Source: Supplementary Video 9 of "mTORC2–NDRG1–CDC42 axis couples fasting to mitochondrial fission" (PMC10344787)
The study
The authors ask how fasting and lipid supply affect the shape and division of mitochondria, using mouse liver and cultured cells. They test the kinase complex mTORC2 and one of its known targets, the protein NDRG1.

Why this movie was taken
It belongs to a set of live recordings comparing normal NDRG1 with a mutant, S336A, in which serine 336 is replaced by alanine so that this site cannot be phosphorylated. This one shows the mutant, in NIH3T3 mouse fibroblasts given control siRNA. Red is mCherry-tagged NDRG1 S336A; green is MitoTracker Green, which labels mitochondria. Cells were stained for 30 min in serum-free medium, then imaged by confocal microscopy (63x, single plane). It is a single merged panel. A thin white box marks a small region and changes position between the first and last frames; the caption does not explain it. The methods give one frame per 27 s for two-channel imaging, over 10 min; no clock or scale bar is visible, so the exact times of these 16 frames are unsure.

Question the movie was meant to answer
How does the mutant NDRG1 behave relative to mitochondria over time, and what happens to mitochondria where the two meet?

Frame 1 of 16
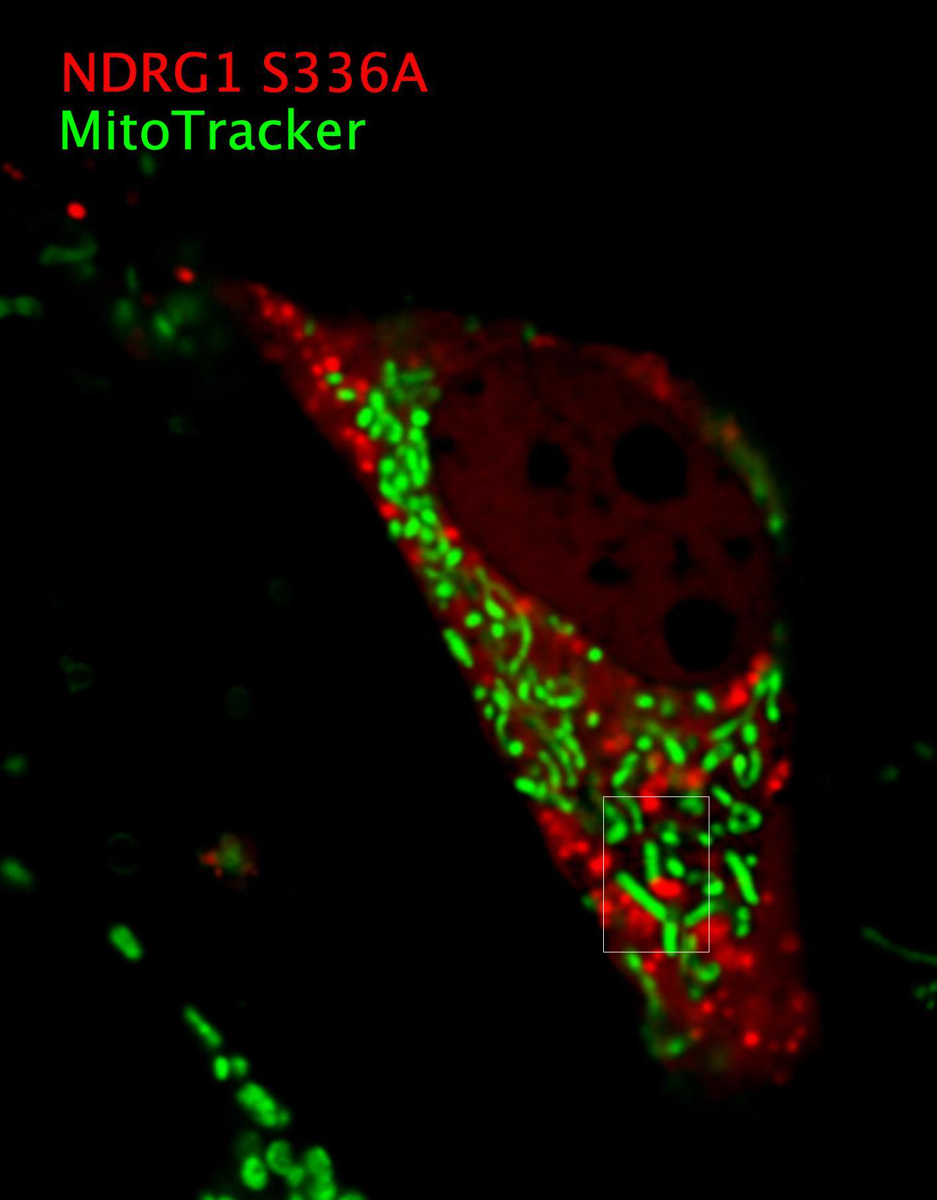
This mouse fibroblast constantly remodels its mitochondria: in mammalian cells generally, DRP1 constricts and divides them, often where ER and actin have already narrowed the tubule, while mitofusins and OPA1 join them again. NDRG1 is mainly cytosolic but is recruited to recycling vesicles, where it binds PI4P and Rab4a [PMC1952073]. It is phosphorylated downstream of mTORC2; SGK1's best-known sites are other residues, such as Thr346, 356 and 366 [PMC5542254]. With alanine at position 336, this NDRG1 cannot be phosphorylated there, so the movie tests whether that site matters for meeting mitochondria and for dividing them.

At the start, the mutant is spread faintly through cytosol and nucleus, leaving the nucleoli dark, and is concentrated in bright puncta along the cell margins, in both tapering ends and among the mitochondria. The puncta are probably vesicles or endosomes, though overexpressed protein could also aggregate. The mitochondria are mostly separate short rods and spheres, with some longer curved tubules beside the nucleus, although one optical plane can make a continuous tubule look broken. In the boxed region, a large NDRG1 body lies against the end of one rod and close to a longer one, so loss of S336 phosphorylation does not prevent close apposition. Whether that contact lasts or leads to division cannot be judged yet.

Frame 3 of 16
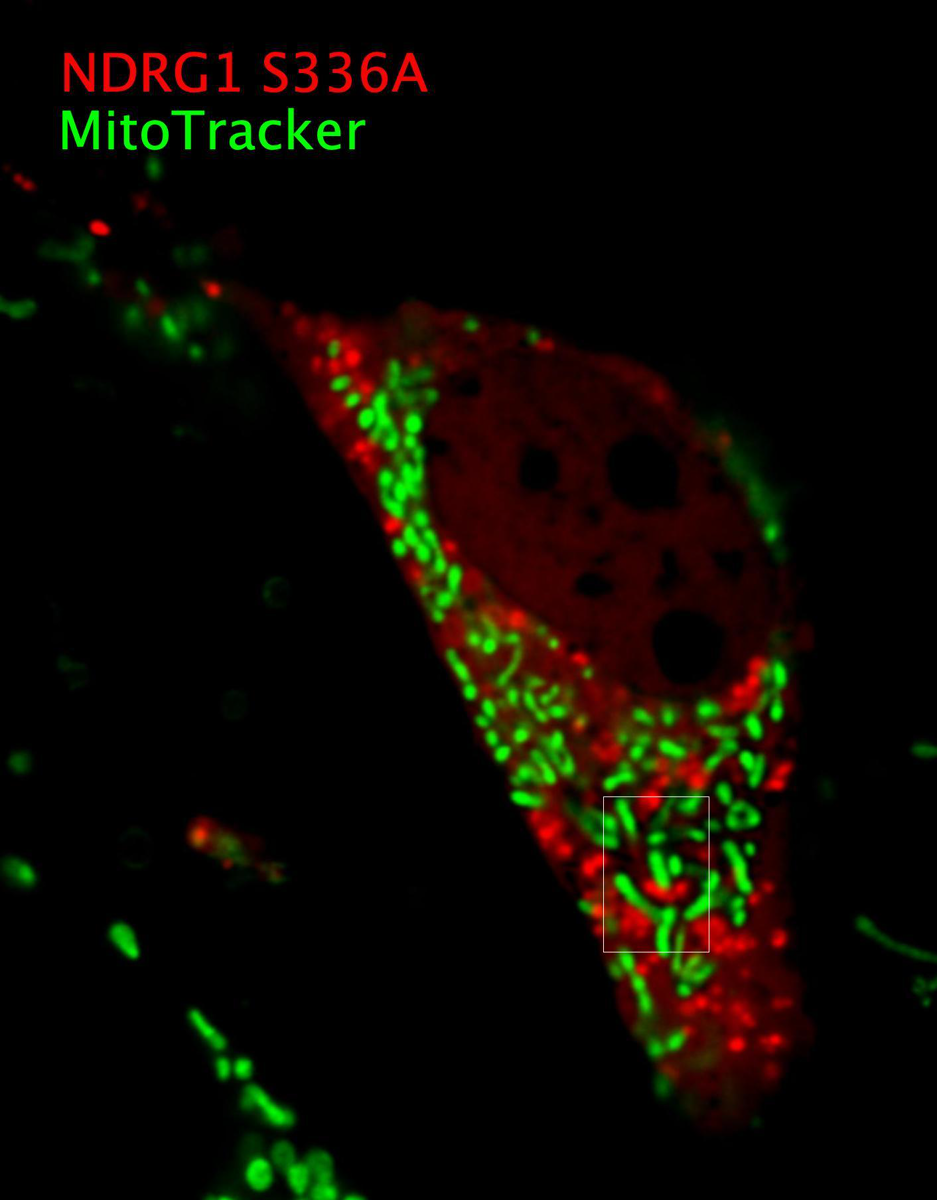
The mutant NDRG1 stays beside the same mitochondria in the boxed region across all three frames, probably close to a minute, so this contact is more than a passing collision. The NDRG1 body changes from a compact oval to a lobed crescent, as a deforming endosome or a cluster of several vesicles might, which makes a rigid aggregate less likely. It still sits at the end of the short rod, while the longer rod bends into a curve below it. That rod does not clearly divide: its brief dimming reverses, so it probably tilted out of the optical plane. Contact has therefore not yet led to fission, though this interval is too short to say the mutant prevents it.

The whole fibroblast is also shifting. NDRG1 puncta in the thin process move together toward the cell body as the opposite, broad end advances, suggesting tail retraction with forward protrusion. Some organelle displacement therefore reflects cell movement rather than independent transport.

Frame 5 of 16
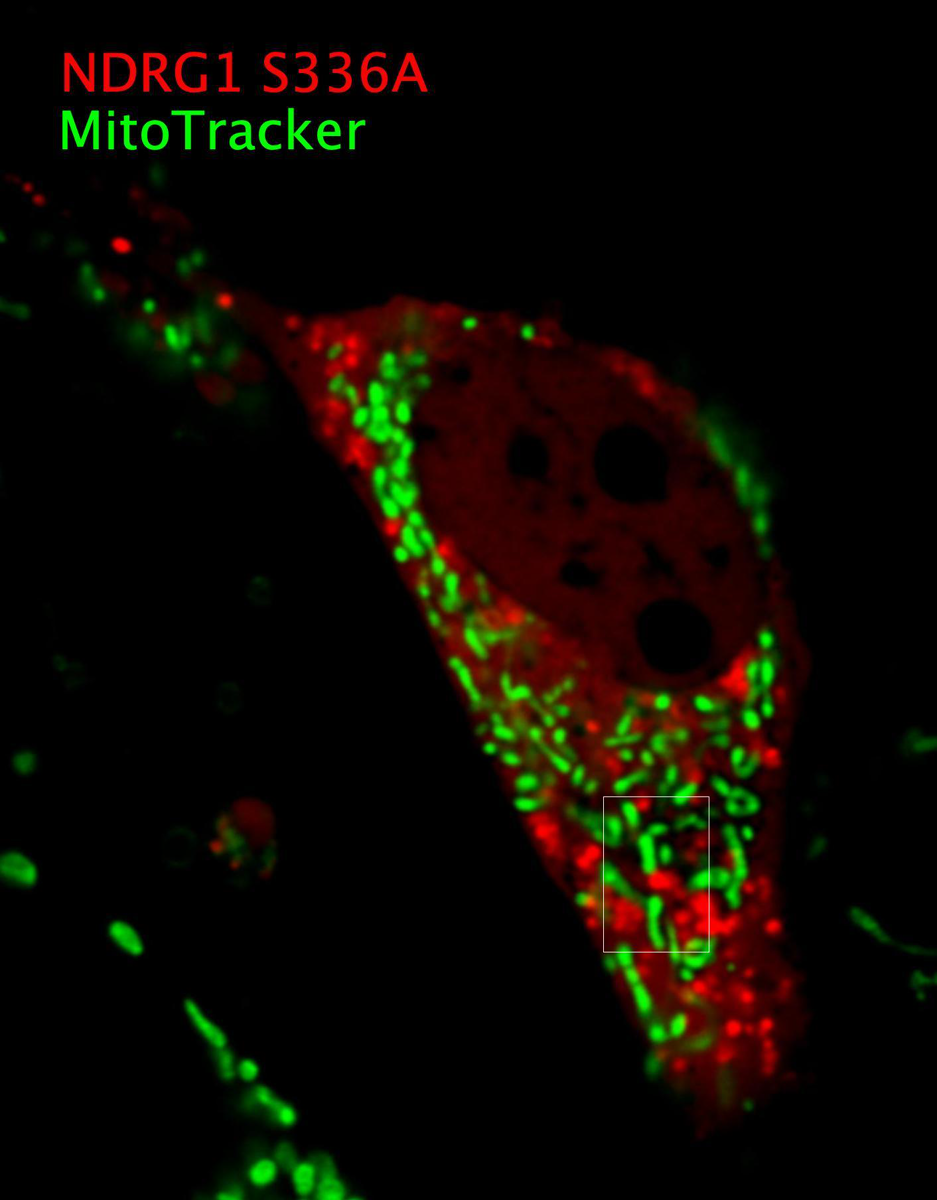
The mutant NDRG1 still holds its place among the boxed mitochondria. The crescent draws back into a compact body, pressed between the end of the short rod and the top of the lower one, and more NDRG1 bodies collect along the lower rod's other side. A deforming endosome or regrouping vesicles could produce this, and S336 phosphorylation is evidently not needed for it.

The curved mitochondrion is now a possible division site. Its oblique arm, joined to the lower segment in frame 3, fades to about half its brightness, leaving that segment more distinct. This could be constriction or fission, but the whole arm dims, so it may be tilting out of the plane. Only lasting separation would show division.

Mitochondria are also meeting. Just outside the box, a rod and a pair of short beads, separate until frame 3, touch in frame 4 and look continuous in frame 5, as end-to-end fusion would, though abutting membranes could look the same. Within the box, a small mitochondrion touches the short rod's end opposite the large NDRG1 body.

Tail puncta keep moving toward the cell body, but the nucleus shifts slightly toward the tail, and the broad end nearly stops advancing and narrows at its tip. Steady forward migration therefore fits less well; local contraction is possible.

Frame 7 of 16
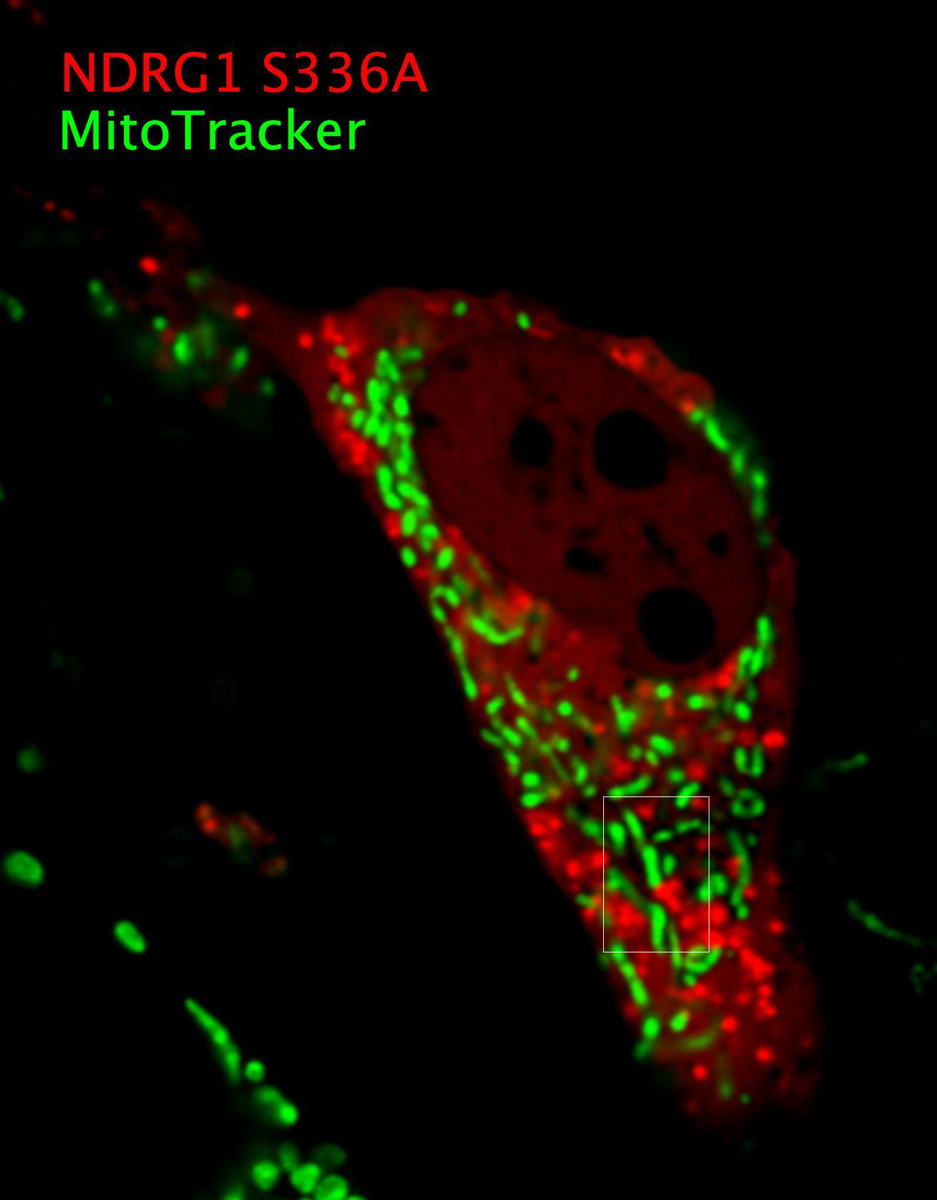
The curved mitochondrion in the boxed region probably did not divide. Its oblique arm is dimmest in frame 6, then brightens and runs without a clear gap into the lower segment, so the thinning I flagged was more likely tilt out of the optical plane than fission, although separation and rapid re-fusion cannot be excluded. The mutant NDRG1 body remains wedged between this tubule and the short rod, so apposition again occurs without a convincing cut. At the short rod's other end, the small mitochondrion comes away by frame 6, and in frame 7 a different neighbouring rod, separate from the start, arrives end to end. Both look like brief meetings between mitochondria.

One NDRG1 body near the cell margin, beside the perinuclear mitochondria, briefly looks ring-shaped, as protein on the surface of an enlarged endosome would. That favours vesicles over solid aggregates. Diffuse NDRG1 brightens by about a fifth in nucleus and cytosol together at frame 6, probably a change of plane or detection rather than new protein.

The cell cortex is active: a rounded protrusion beside the nucleus appears and withdraws, followed by a bulge further along that margin, probably contractility-driven blebs. Tail puncta and nucleus keep shifting as before, but the broad end now spreads sideways, so its narrowing was not sustained and whole-cell contraction is too strong a reading.

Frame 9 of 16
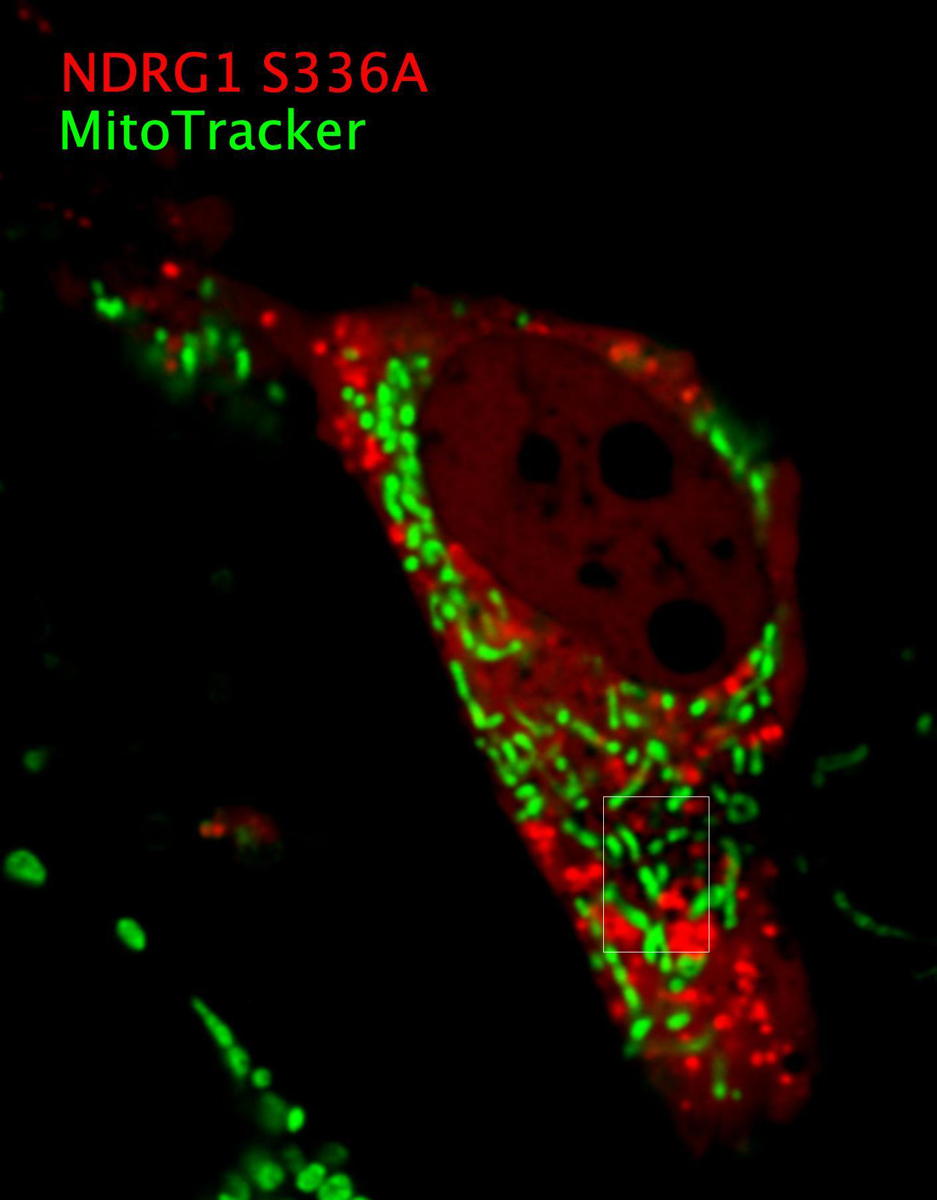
The mutant NDRG1 bodies gather more tightly around the boxed mitochondria. Separate puncta beside the curved tubule draw into a dense cluster, probably vesicles bunching or docking, while the original body still sits against the short rod. Contact therefore persists without S336 phosphorylation.

The short rod and the neighbouring rod that met it end to end in frame 7 part again, still nearly touching in frame 8 and separated by a clear gap in frame 9. Because both were distinct mitochondria in frames 1 to 6, this is not division of a single rod. They may only have abutted, or fused briefly and split again, a 'kiss and run' sequence described in other cells [PMC3359327]. The meeting point is at the rod's end away from the large NDRG1 body. Nearby short pieces that could suggest a fragmenting tubule were already separate. The curved tubule's oblique arm brightens further, supporting my doubt that it divided.

The margin beside these mitochondria caves inward, leaving a ring-shaped mitochondrion where cytosolic NDRG1 is barely visible; the cell probably thins or retracts locally. A rounded swelling appears on the tail, and the bulge beside the nucleus spreads along the edge. The nucleus, after drifting toward the tail, now moves back toward the broad end.

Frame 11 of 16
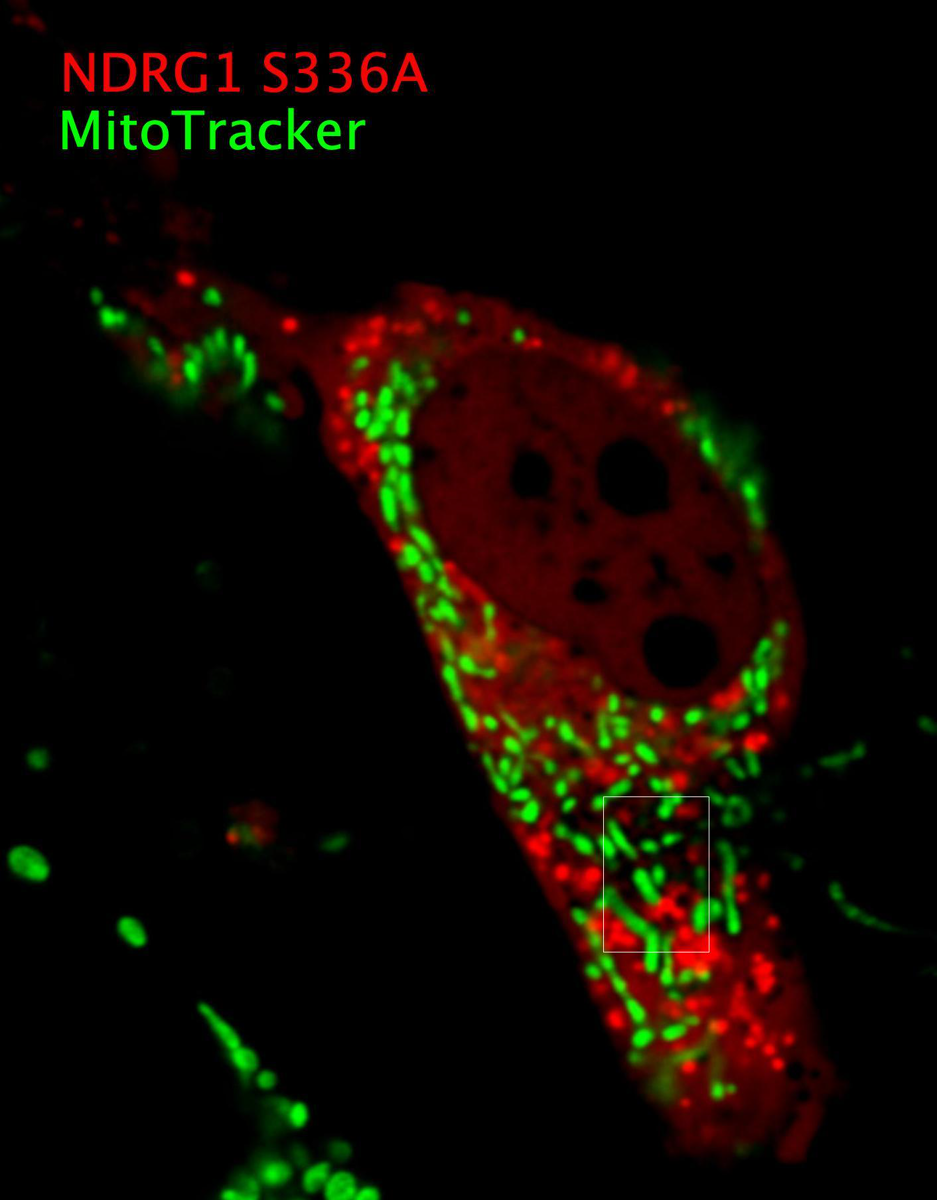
The short rod and its neighbour are near each other in frame 10 but cleanly apart in frame 11, as expected of two mitochondria that met and parted. The mutant NDRG1 body still touches the short rod's other end, and it now branches into lobes around a small dark space. This is more like linked vesicles or the coat of a vacuole than a solid aggregate. The curved tubule's oblique arm is bright and continuous with its lower segment despite its NDRG1 neighbours, so prolonged contact alone is not enough to divide it. The NDRG1 cluster beside the lower rod stays dense and broad, with individual puncta resolving within it, which also suggests grouped vesicles.

Outside the box, near the indented margin, the rod and beads that joined by frame 5 now form one long, straight mitochondrion. The union has lasted about seven frames, probably close to three minutes, so fusion is plausible, although one plane cannot prove a shared interior. Mitochondria can therefore probably still join while NDRG1 contacts persist nearby.

The nucleus and tail puncta keep moving toward the broad end, where a finger-like protrusion forms beside clear spaces, perhaps folding edge or macropinosomes. The bulge beside the nucleus flattens into the margin, consistent with a retracting bleb.

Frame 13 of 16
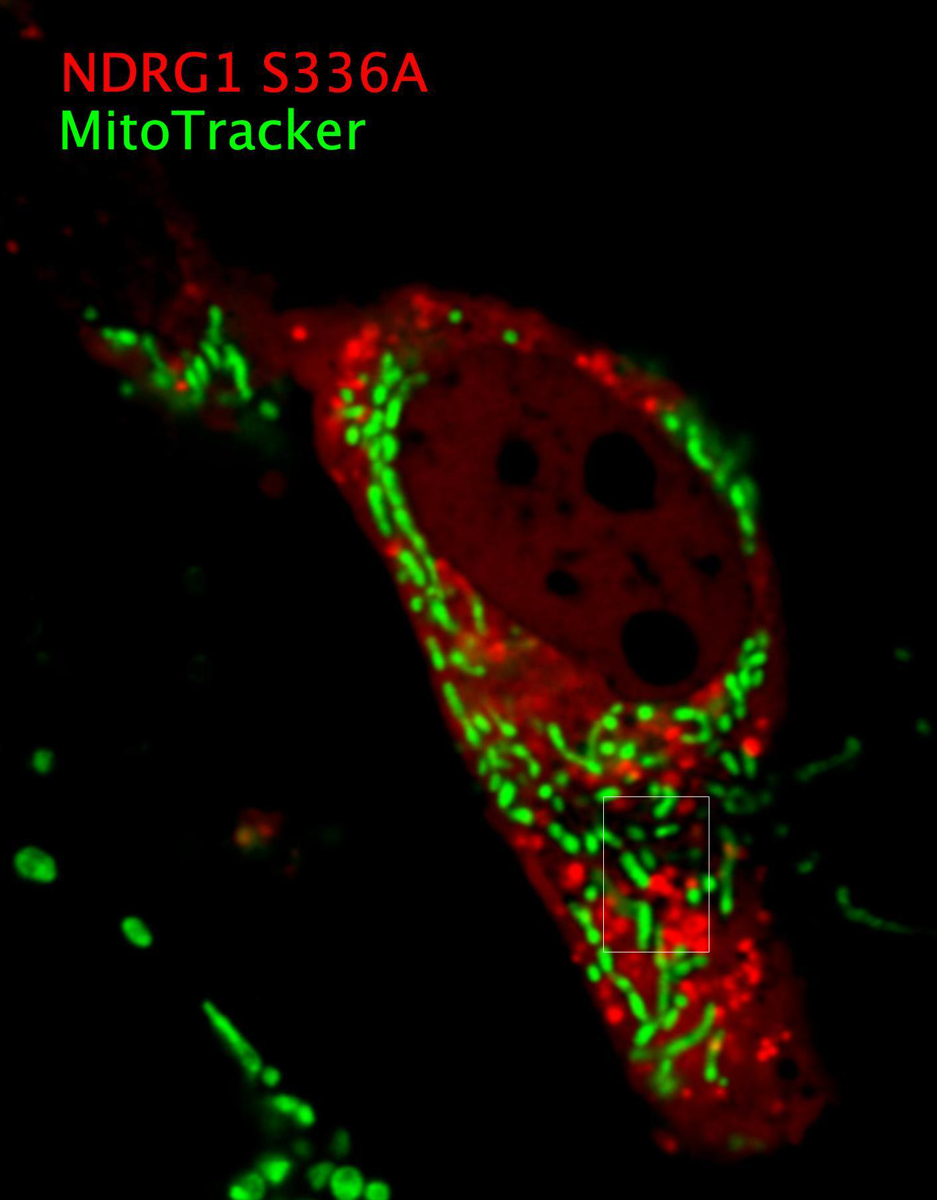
The mutant NDRG1 bodies stay packed among the boxed mitochondria, and a possible division appears. A thick, two-lobed mitochondrion bordering the NDRG1 cluster resolves into two small round pieces by frame 12, still so in frame 13, while a small NDRG1 punctum sits directly against one of them. Fission at a contact could do this, but the gap is incomplete: about a third of the brightness remains between the pieces, far more than between the clearly separate short rod and its neighbour. A curved mitochondrion crossing the optical plane twice is therefore equally possible. The lobed NDRG1 body still touches the end of the short rod. The curved tubule's oblique arm dims along its length, as it did before recovering, so tilt remains likelier than division. The NDRG1 cluster shrinks somewhat but stays dense.

Below the nucleus, short mitochondria give way to a longer curved tubule, and others become distinct at the broad end, through fusion or movement into the plane; fragmentation is therefore not spreading uniformly.

The finger at the broad end merges into a smooth margin, and the nucleus now shifts sideways, slightly toward the tail. Its earlier advance was not sustained, so fluctuating contractility fits better than steady migration.

